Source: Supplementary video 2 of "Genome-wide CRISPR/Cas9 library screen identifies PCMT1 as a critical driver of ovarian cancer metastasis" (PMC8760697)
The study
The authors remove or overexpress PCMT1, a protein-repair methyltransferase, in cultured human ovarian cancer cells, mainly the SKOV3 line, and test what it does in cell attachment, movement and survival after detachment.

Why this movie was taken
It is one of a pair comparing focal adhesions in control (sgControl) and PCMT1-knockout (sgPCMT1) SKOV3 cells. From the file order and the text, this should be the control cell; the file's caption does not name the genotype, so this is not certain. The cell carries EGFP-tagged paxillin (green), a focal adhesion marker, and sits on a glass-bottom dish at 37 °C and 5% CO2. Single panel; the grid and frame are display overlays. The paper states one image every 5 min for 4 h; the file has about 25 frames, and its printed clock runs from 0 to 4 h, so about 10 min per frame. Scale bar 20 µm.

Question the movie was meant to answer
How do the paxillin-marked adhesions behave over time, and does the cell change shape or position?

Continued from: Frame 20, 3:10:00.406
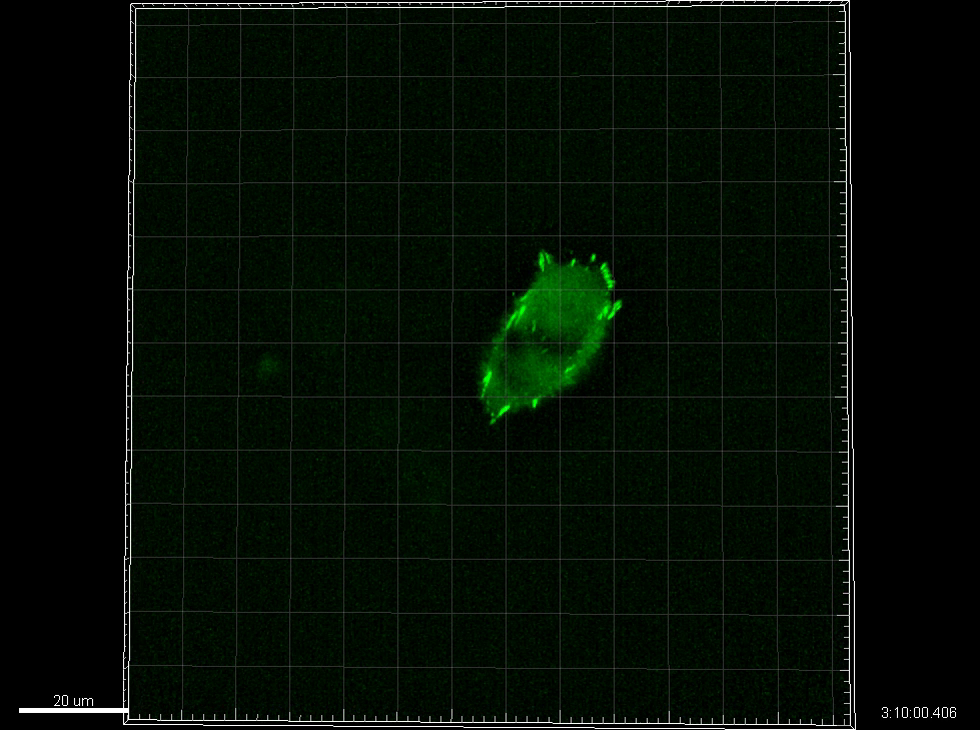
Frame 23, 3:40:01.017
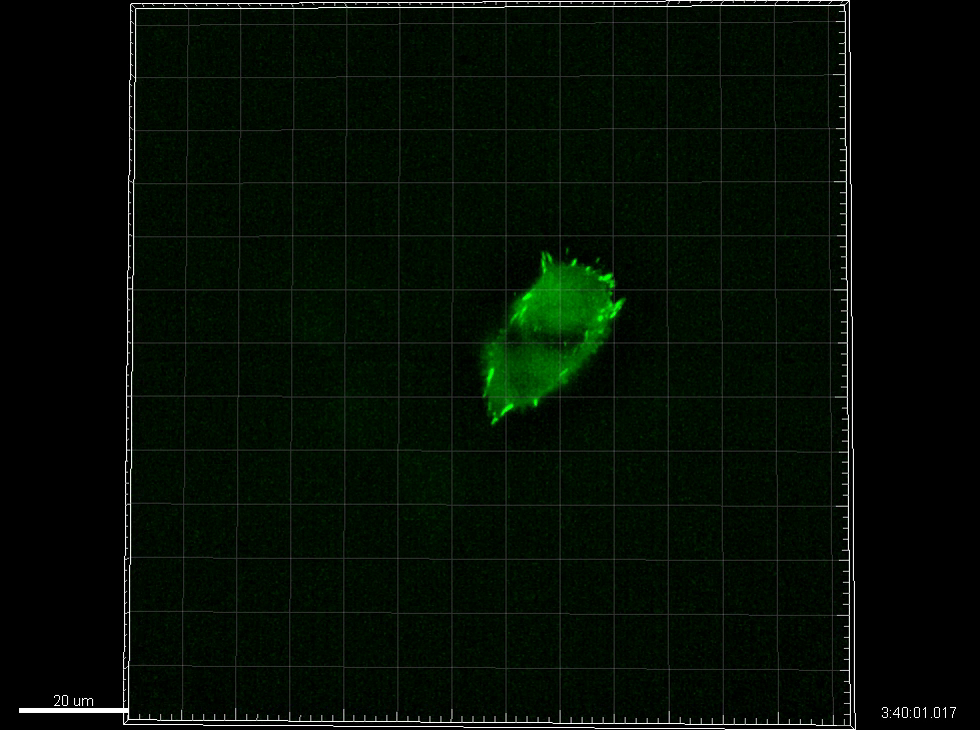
The cell has paused its contraction again, holding its overall length while it trims contacts at the upper end. The upper body edge barely moves. The forked plaque on the shoulder opposite the side corner thins but still juts from the body, so the failure suggested earlier has not followed. Toward the side corner, the row of adhesions loses its outer part and breaks into short spots by 3:30. Tiny paxillin spots brighten just beyond the edge, then dim by 3:40 without any advance, so they were short-lived contacts.

The lower flank opposite the side corner bulges outward by about 1 µm, beginning by 3:20, while the margin below the side corner draws back by a similar amount. The bulge carries diffuse paxillin but no clear new adhesions, and a few rounded lobes nearly 2 µm wide appear along the lower margins at 3:20 and are gone 10 minutes later. They are probably blebs, so pressure-driven shape change fits better than anchored protrusion. The plaque just below the bulge lengthens slightly and narrows. A small adhesion under the upper body fades.

The shortened lower-tip anchor and the side corner persist, without net migration. The dim zone flattens into a band across the cell, about 18 by 5 µm, so whether the nucleus still lies there is uncertain.

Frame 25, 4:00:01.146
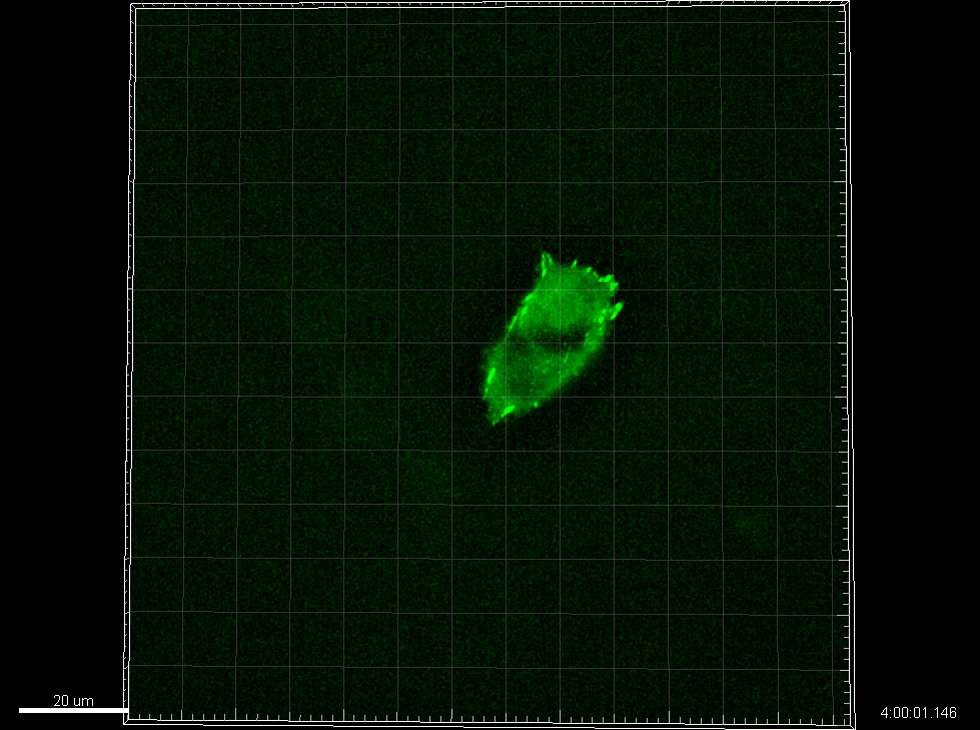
The cell stays paused, keeping its compact footprint while it sheds weak contacts and realigns others. The small adhesion on the lower margin below the side corner vanishes by 3:50, and its neighbour nearer the lower tip dims. The tiny paxillin spots beyond the upper edge persist or rebrighten at 3:50, then largely disappear by 4:00 without any advance, again short-lived contacts. On the flank opposite the side corner, clustered short streaks become a thinner chain along the margin, perhaps as actomyosin tension aligns them. Fine puncta reappear under the lower body, but the whole image is brighter, so new assembly is uncertain.

The forked shoulder plaque, lower-tip plaques and side corner still hold, although the outermost lower-tip contact dims. The flank bulge stops growing and draws back by up to 1 µm. Over 4 hours, the cell shortens from about 55 to 33 µm and its footprint shrinks by nearly a third, mainly by releasing and retracting its upper end. The concave margin between side corner and lower tip has become convex, ending 4–5 µm farther out, but without strong new adhesions or extension of either corner. This is contraction and rounding with adhesion turnover, not sustained migration.

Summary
This SKOV3 cell balances actomyosin pull against integrin adhesions on the glass. EGFP-paxillin reports where adhesions assemble, persist and come apart, though not the force each carries. At 0:00 the cell is stretched about 55 µm between plaques at two tips and a side corner. Over the first 50 minutes it exchanges small contacts within nearly the same footprint, including a flank anchor that sharpens at 0:40, brightens until 1:10 and is gone by 1:40, while its ends draw about 3 µm closer. Meanwhile a dim oval, probably the nucleus, moves toward the lower tip by about 7 µm between 0:10 and 1:20, starting before the upper anchors fail. By 1:10 the longest upper-tip plaque shifts about 2 µm inward; it fragments by 1:30, a second upper plaque goes with it, and the body retracts about 8 µm. The surviving plaque lengthens, probably under extra load, then shortens mainly from its outer end (2:20–2:40) and is gone by 3:00. The body edge withdraws another 3 µm or so, then largely stops. By 4:00 the cell is compact, about 33 µm long, with mostly peripheral contacts. The lower-tip and side-corner regions stay attached throughout, though the main lower-tip plaque halves in length around 3:10.

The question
Partly answered. The adhesions are dynamic but have very different lifetimes: some fine contacts come and go within one or two 10-minute frames, large upper plaques last about 1.5 to 3 hours, and the lower-tip anchor lasts all 4 hours, shortened. The cell clearly changes shape, as 0:00, 1:40, 2:40 and 4:00 show. Its centre moves about 9 µm away from the old upper tip, mainly because that end retracts; the margin between side corner and lower tip fills out by about 5 µm, without strong new adhesions, and neither corner extends. A shared shift of the remaining anchors, about 6 µm, is probably stage drift, but there is no fixed reference. One cell of uncertain genotype cannot show what PCMT1 does, and 10-minute frames miss fast turnover.

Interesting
First, the surviving upper plaque lengthens from about 5 to 9 µm as its neighbours fail (1:10–1:40), then shortens from its outer end. This could be load transfer followed by disassembly or membrane peeling. Lengthening is clear; the cause is a guess. Traction force microscopy with faster paxillin and membrane imaging, plus laser-cutting one anchor, would test it.

Second, the probable nucleus moves toward the lower tip before the upper tip lets go. Its size, about 14 by 9 µm, matches the sharply outlined nucleus in the other cell of the pair, but it cannot be followed securely after 1:30, when it merges with a second dim patch. Whether its shift helps unload the upper anchors or only reports the same contraction is open. A DNA dye, with myosin or dynein inhibition, would test it.

Third, adhesions beneath the body largely disappear while marginal ones shorten or align with the edge (compare 0:40 with 4:00). Marginal adhesion area also falls, so this is net loss, greatest in the centre, rather than simple transfer to the periphery. I am moderately confident, because focus and brightness vary. Imaging actin and myosin together with paxillin in TIRF would help.

Fourth, the cell contracts and rounds without anchored protrusion, with brief blebs at 3:20. It could be an interrupted migration cycle, early pre-mitotic rounding, or stress from light or EGFP-paxillin expression; the movie cannot separate these. Longer imaging with a cell-cycle reporter, at lower light dose and endogenous tag levels, across many cells would.

